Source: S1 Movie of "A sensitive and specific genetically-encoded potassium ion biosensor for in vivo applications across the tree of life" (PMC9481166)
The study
The authors engineer GINKO2 and test it in bacteria, plants, mice and flies. In plants they use Arabidopsis thaliana seedlings stably expressing GINKO2 under the constitutive g10-90 promoter.

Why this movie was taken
It is part of the salt stress test in roots. It shows the root tip of a seedling depleted of K+ beforehand (6 h on 0 mM KCl with 2 µM valinomycin, a K+ ionophore). The root sits in a microfluidic chip under constant flow, first in control solution (0 mM NaCl), then in 100 mM NaCl, applied at time 0; the label "Salt ON" marks the treatment. Three panels show the same root: left, GINKO2 excited at 488 nm (green); middle, excited at 405 nm (magenta); right, overlay. Emission is 500-550 nm in both. The sensor's 488/405 ratio rises with K+; it is also sensitive to pH. Spinning disk microscope, 20x objective. The printed clock runs from -06:00 to 12:00, read as min:s, so about 30 s per frame. No scale bar is given.

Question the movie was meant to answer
Does the GINKO2 signal in the root tip change when NaCl is applied, and if so how, when and where?

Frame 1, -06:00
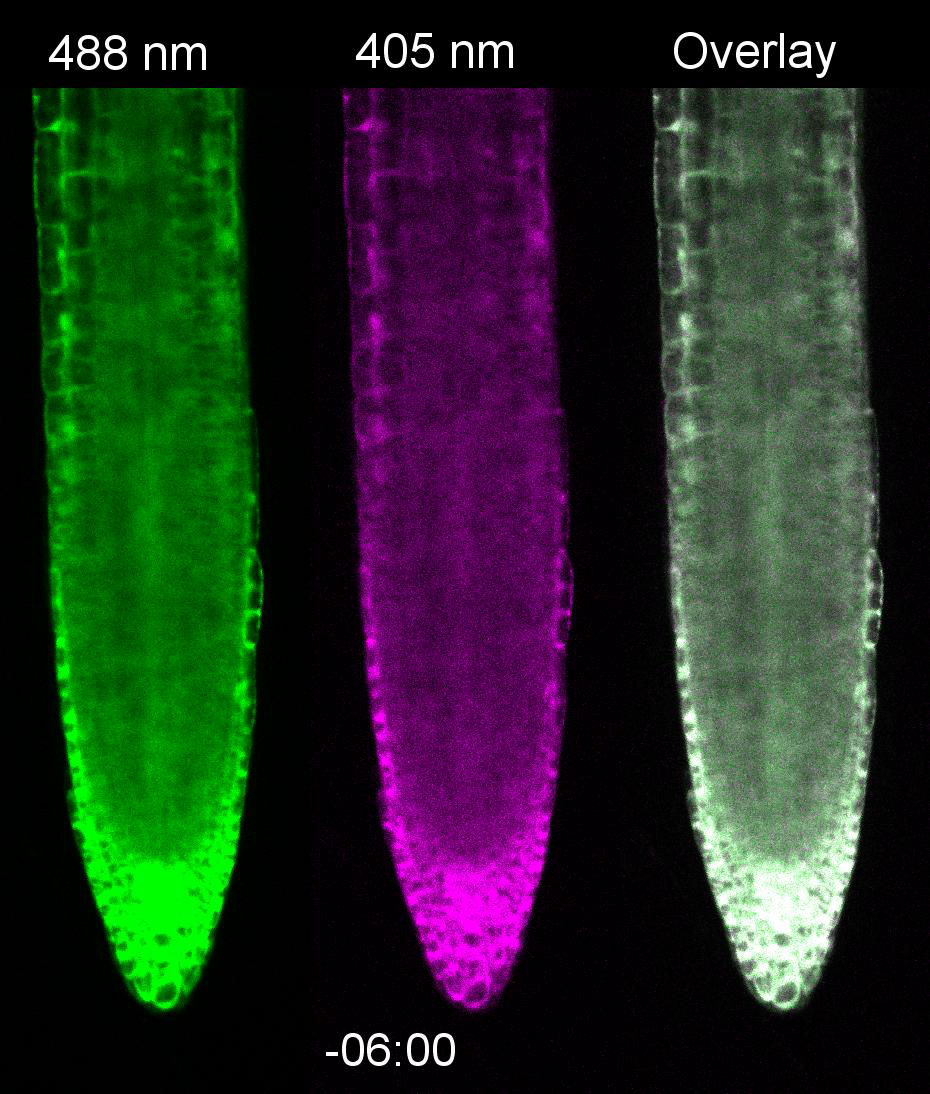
This is a growing Arabidopsis root tip at rest in salt-free solution, starved of K+ beforehand so that its cytosolic K+ has probably been lowered. The root cap sheathes the meristem, where small, cytoplasm-rich cells divide. Further from the tip, epidermal cells are longer, with the sensor confined to a thin rim around a large dark vacuole, so GINKO2 is reporting on the cytosol rather than the main K+ store.

In plant roots generally, plasma-membrane H+-ATPases maintain a negative membrane voltage that draws K+ in through channels such as AKT1 and powers H+-coupled carriers such as HAK5. Sodium entering through cation channels depolarises the membrane, which can drive K+ out through channels such as GORK, while SOS1 and vacuolar exchangers remove Na+ from the cytosol. The experiment asks whether NaCl changes the 488/405 ratio, and in which tissues.

The columella and lateral root cap are brightest at both excitations, so this pattern mostly reflects sensor abundance and optical access, not high K+; the dim interior lies deeper and scatters light. The overlay is nearly neutral and slightly 488-weighted throughout the interior, in meristem, stele and older tissue alike, but display scaling prevents reading absolute K+ from it. Intact outlines and clear vacuoles suggest the cells survived depletion.

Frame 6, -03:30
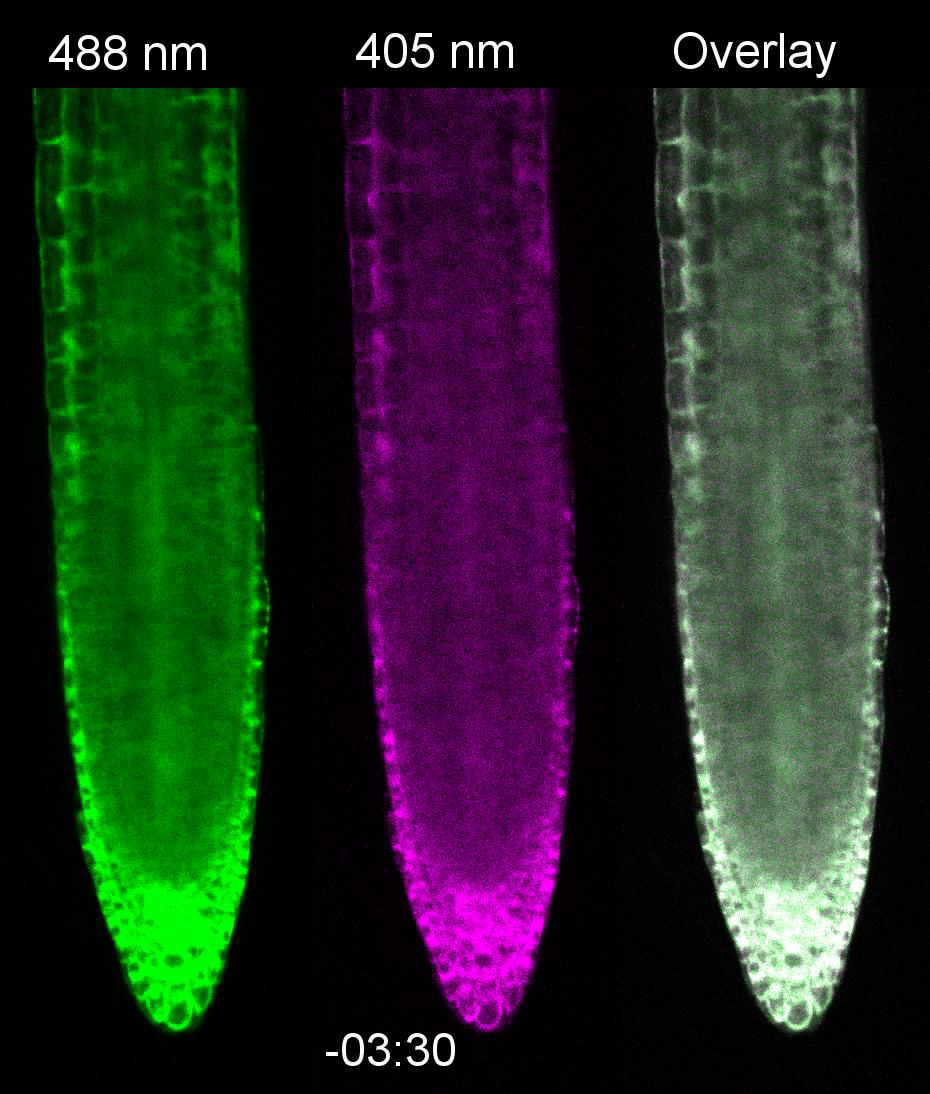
The root keeps its cytosolic K+ signal steady and appears to keep growing, which sets the baseline for the salt test. The tip advances along its axis in small, fairly even steps, while the oldest vacuolated epidermal cells in view move only about three-quarters as far. Most of the advance therefore probably comes from cells elongating shootward of this view, pushing the meristem and cap ahead. The rest arises within the view, mainly where cells leave the meristem and begin to expand; drift in the chip could add to the shared movement but would not by itself stretch the tissue. In growing roots generally, such elongation needs turgor, with water drawn in by vacuolar solutes as walls loosen, so continued growth would imply that the K+-depleted cells still hold enough osmotic solute.

GINKO2 shows no sustained change in the 488/405 balance in the meristem, stele or older tissue. Both excitations dim together by a few per cent, as slight bleaching or focal drift would produce. Any K+ leak or recovery after depletion is thus too slow to see here, and medium flow and repeated excitation alone are not visibly shifting the ratio.

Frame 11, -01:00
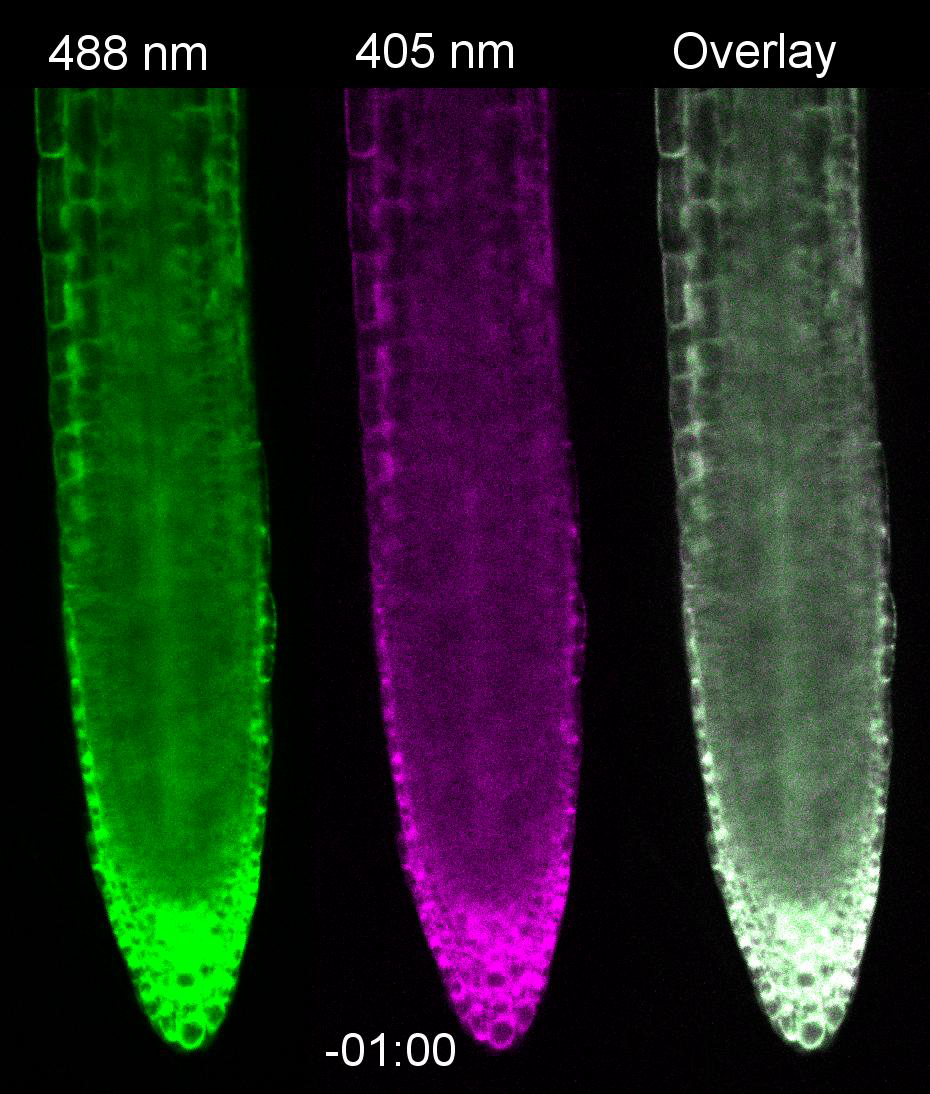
The root is still at its pre-salt baseline, with GINKO2 reporting steady cytosolic K+ and pH while growth apparently continues. The cap, meristem and stele show no lasting shift in 488/405 balance, so any salt response should stand out against a flat baseline.

The tip advances again in small steps, and the vacuolated epidermal cells farthest from it still move about 70% as far. Some elongation therefore continues within this view, chiefly in the transition zone where cells leave the meristem and begin to expand, with the larger share farther shootward. A slight change in focal plane leaves the exact share uncertain, but the same graded motion in successive intervals supports tissue extension over simple drift.

The tip also swings sideways while the older end barely moves. Slightly unequal elongation on the two flanks could do this, but so could the flow gently pivoting the root. Cell outlines remain intact, with no sign of plasmolysis.

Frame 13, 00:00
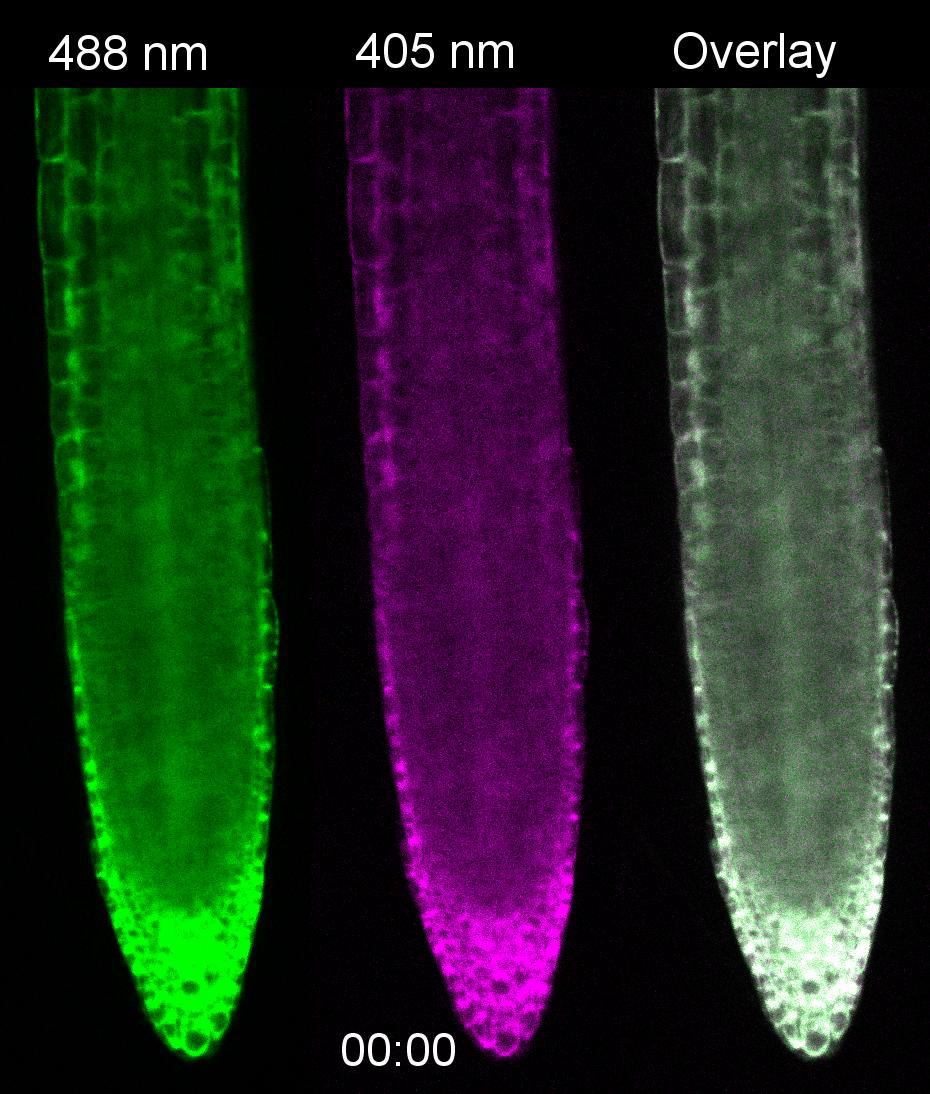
The root reaches the nominal salt switch still behaving like an unstressed root, so this frame works best as the last baseline point. The "Salt ON" label has not appeared. The tip keeps advancing without shortening or recoil, while the oldest epidermal cells in view move roughly two-thirds as far, which again fits some cell expansion within the field.

In plant roots generally, 100 mM NaCl lowers the external water potential by nearly 0.5 MPa. Cells lose water and turgor within seconds to minutes, so elongation stalls and the root may shrink slightly, often without plasmolysis. Continued advance therefore suggests that salt has not yet reached the cells, or has only just arrived.

GINKO2 shows no clear change in 488/405 balance in the cap or stele, and the interior keeps the slight 488 weighting it has had throughout the baseline. Sharper walls in the older cortex and epidermis probably reflect a small focal shift, not a K+ or pH response.

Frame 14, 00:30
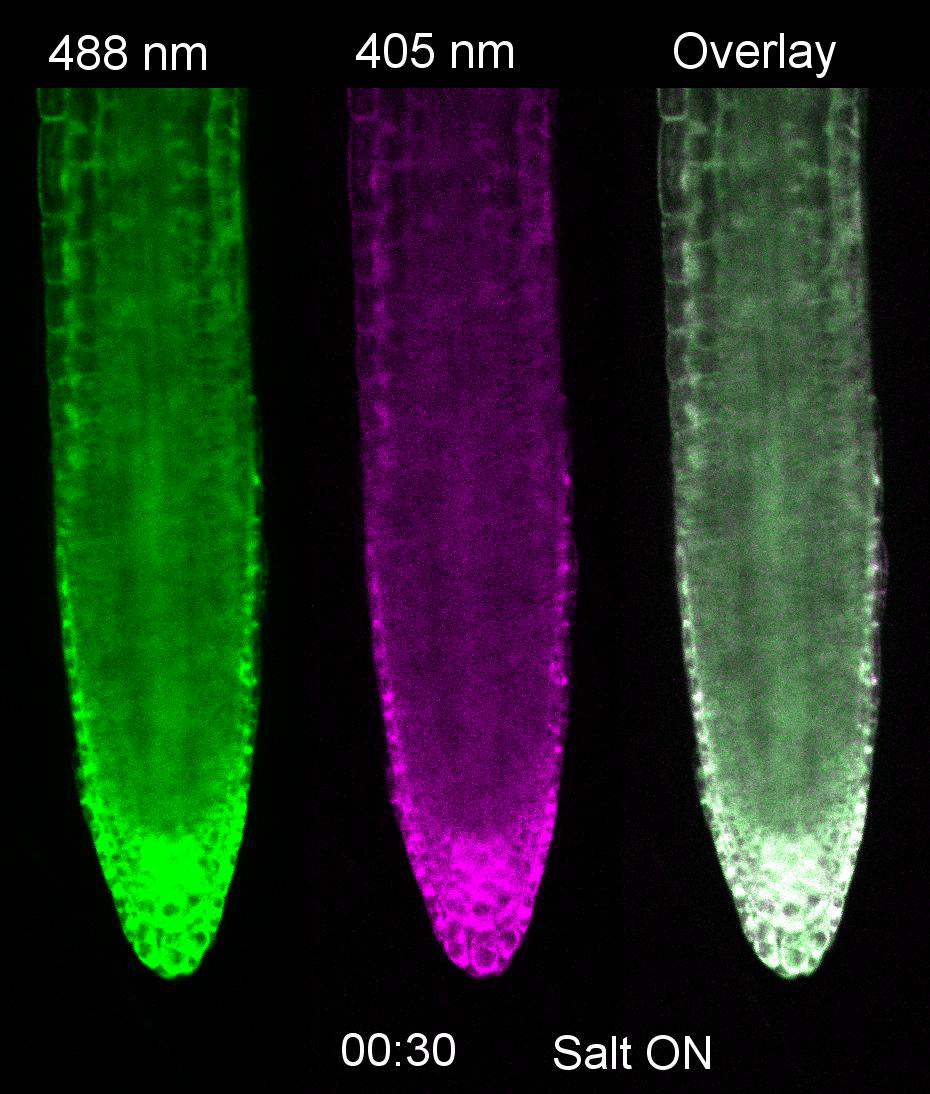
The root loses water as salt reaches it, and the steady advance reverses abruptly. With "Salt ON" now showing, the tip recoils far more than it advanced in any earlier step. The oldest epidermal cross-walls retreat a little over half as far as the tip, so the visible root shortens by roughly 4-5%, with additional shortening probably in the elongation zone shootward of view. Its width hardly changes, so the tissue shortens mainly along the growth axis. Water leaving by osmosis would lower turgor and let stretched walls recoil elastically. A flow disturbance could add displacement, but would not readily explain this graded shortening. Cells remain intact, without clear plasmolysis.

GINKO2 becomes more 488-weighted throughout the interior, in meristem, stele and older tissue, by roughly 15%: the 488 signal brightens while 405 stays nearly level. This is opposite to what rapid cytosolic K+ loss would produce. A 5% shrinkage concentrates the sensor at both excitations, so it cannot by itself shift the ratio this much; cytosolic alkalinisation, reported in salt-treated Arabidopsis root tips within a few minutes (PMC9960406), or a brief rise in K+ could, though movement and focal change make one frame insufficient. A thin rim of vacuolated outer lateral root cap cells on one flank goes the other way, its ratio falling by about 15%. This is probably the first sign of the salt-induced drop, although motion between exposures could contribute.

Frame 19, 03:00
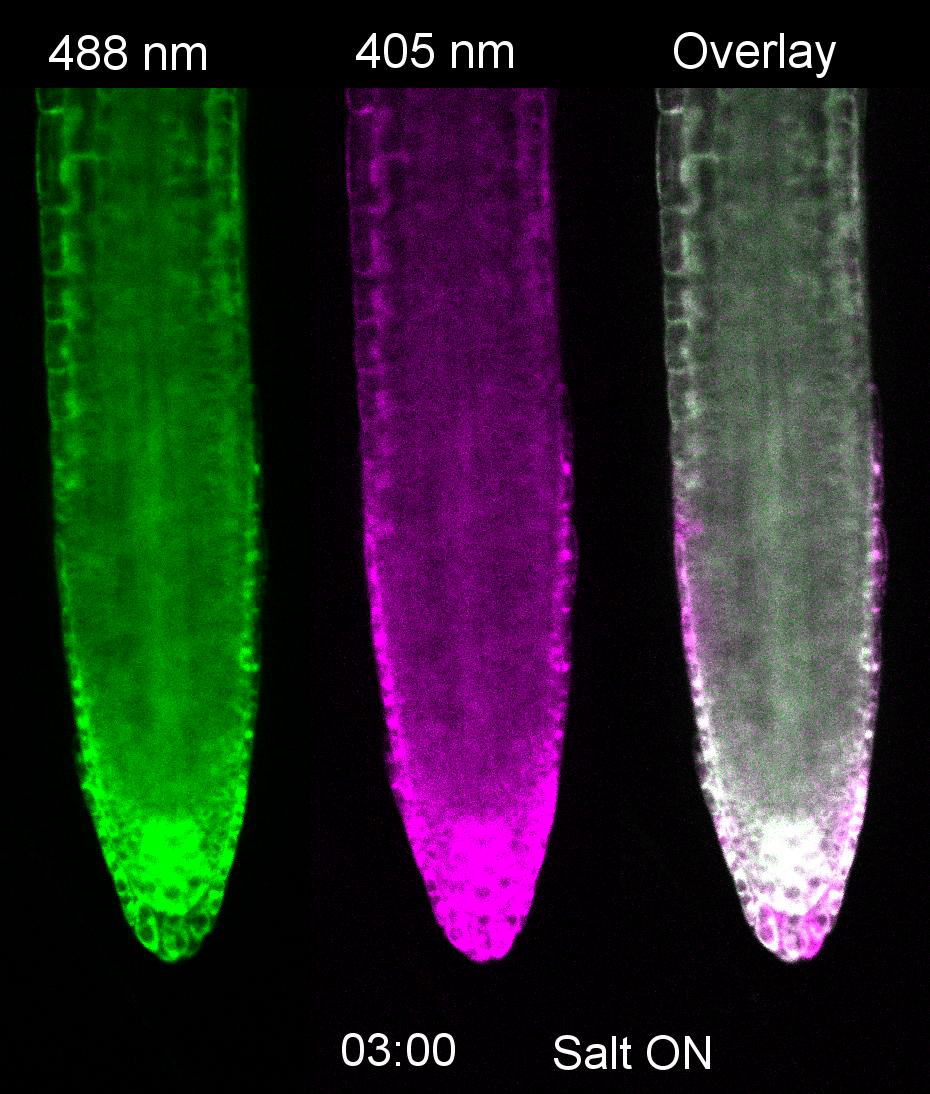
The root's outer cells now lower their GINKO2 488/405 ratio steeply, consistent with K+ loss from cytosol that meets the salt first. The thin outer lateral root cap cells on one flank, already slightly low, fall to less than half their pre-salt ratio by 03:00. A few outermost cells at the cap apex join at 01:00, and at 01:30 a small patch appears on the opposite flank beside the meristem, then spreads tipward along it. The 405 signal rises while 488 falls in the distal cap, so shrinkage or focus alone cannot explain it. In the columella core 405 also climbs, but 488 is saturated, so the size of its drop is hidden.

The interior follows later. Its initial 488-weighted rise lasts about one and a half to two minutes and then reverses; by 03:00 the meristem is about 15% below its pre-salt ratio, the stele about 10%, and the older tissue only about 5%. Some of this signal may be scattered from the flanks.

Na+ entry probably depolarises these cells and drives K+ out, perhaps helped by residual valinomycin, but cytosolic acidification would lower the ratio too.

Shortening continues until about 01:00, by roughly another 1-2%, then stops without clear regrowth, so most osmotic water loss precedes the wider sensor response.

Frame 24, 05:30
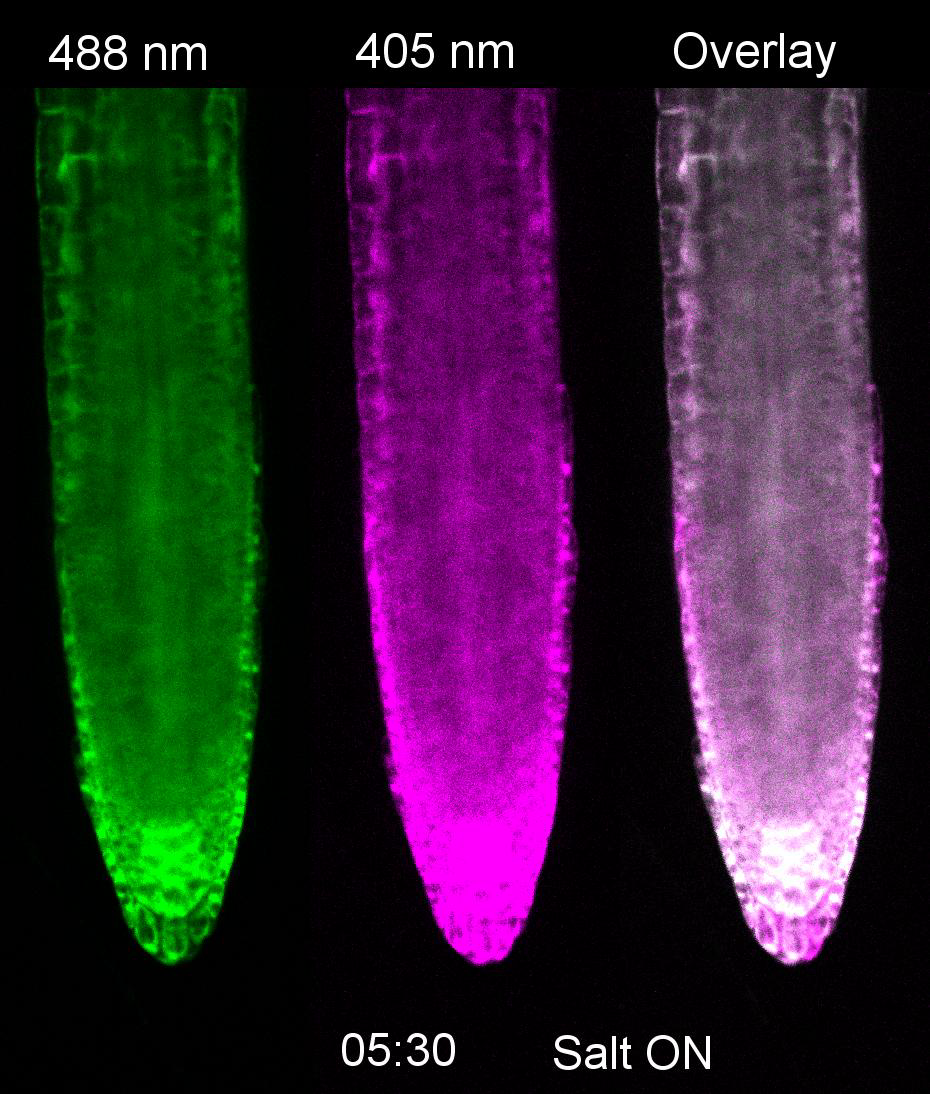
The salt response now moves from the root surface into the whole root. GINKO2's 488/405 ratio falls steeply through the meristem, stele and older cortex and epidermis, almost together. By 05:30 the inner meristem is at about half its pre-salt ratio, with the stele and older tissue at about 55-60%; the stele trails the meristem by only about half a minute. The apical cap and the flanks beside the meristem remain lowest. The 405 signal rises as 488 falls, so bleaching or dilution alone cannot explain it, though some interior signal may be scattered from the flanks.

Young root tissue generally lacks a Casparian strip, so Na+ can move inward along cell walls. Cells probably depolarise and lose K+ in turn, with plasmodesmata perhaps linking inner cells to K+-losing outer ones. Cytosolic acidification would look the same, although a pH sensor in salt-treated Arabidopsis root tips reported sustained alkalinisation of the meristem and elongation zone instead (PMC9960406), and other work has found acidification in root cap and mature epidermis under longer salinity (PMC9783886).

The columella dims at 488 as its saturated 405 stays high, so it probably joins in. The tip barely moves and shows no clear regrowth, so the ratio keeps falling well after the rapid shrinkage ended.

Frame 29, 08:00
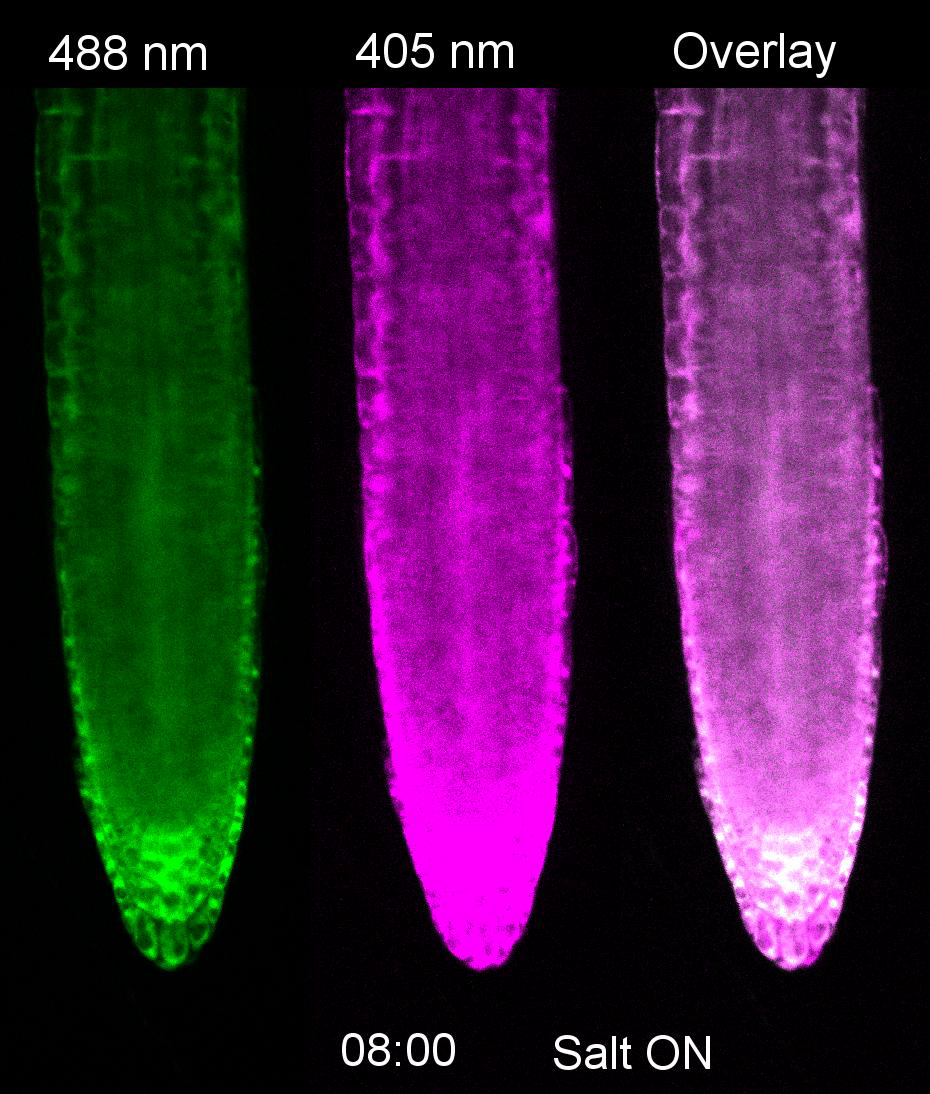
The salt response now takes in the whole root evenly: GINKO2's 488/405 ratio keeps falling, and the stele catches up with the meristem. At 05:30 the stele had already dropped to a little over half its pre-salt ratio; by 08:00 the stele, inner meristem and older tissue all sit at roughly 35%. As before, 405 rises while 488 falls. The fall is gradual, so cytosolic K+ is probably still draining along a steep outward gradient into K+-poor medium, although acidification remains an alternative. Visible recovery would require cells to repolarise or resupply K+ from their vacuoles, and none appears.

The outer cap and flanks stand out less, mainly because inner tissue is catching up. Saturated 405 signal hides whether the cap has reached a plateau, but its 488 signal still fades.

The tip creeps forward by under 1%, while the oldest epidermal cross-walls stay put. Slight turgor recovery through osmotic adjustment could do this, but a focal change in the cap makes it tentative. The intact outlines argue against gross cell rupture.

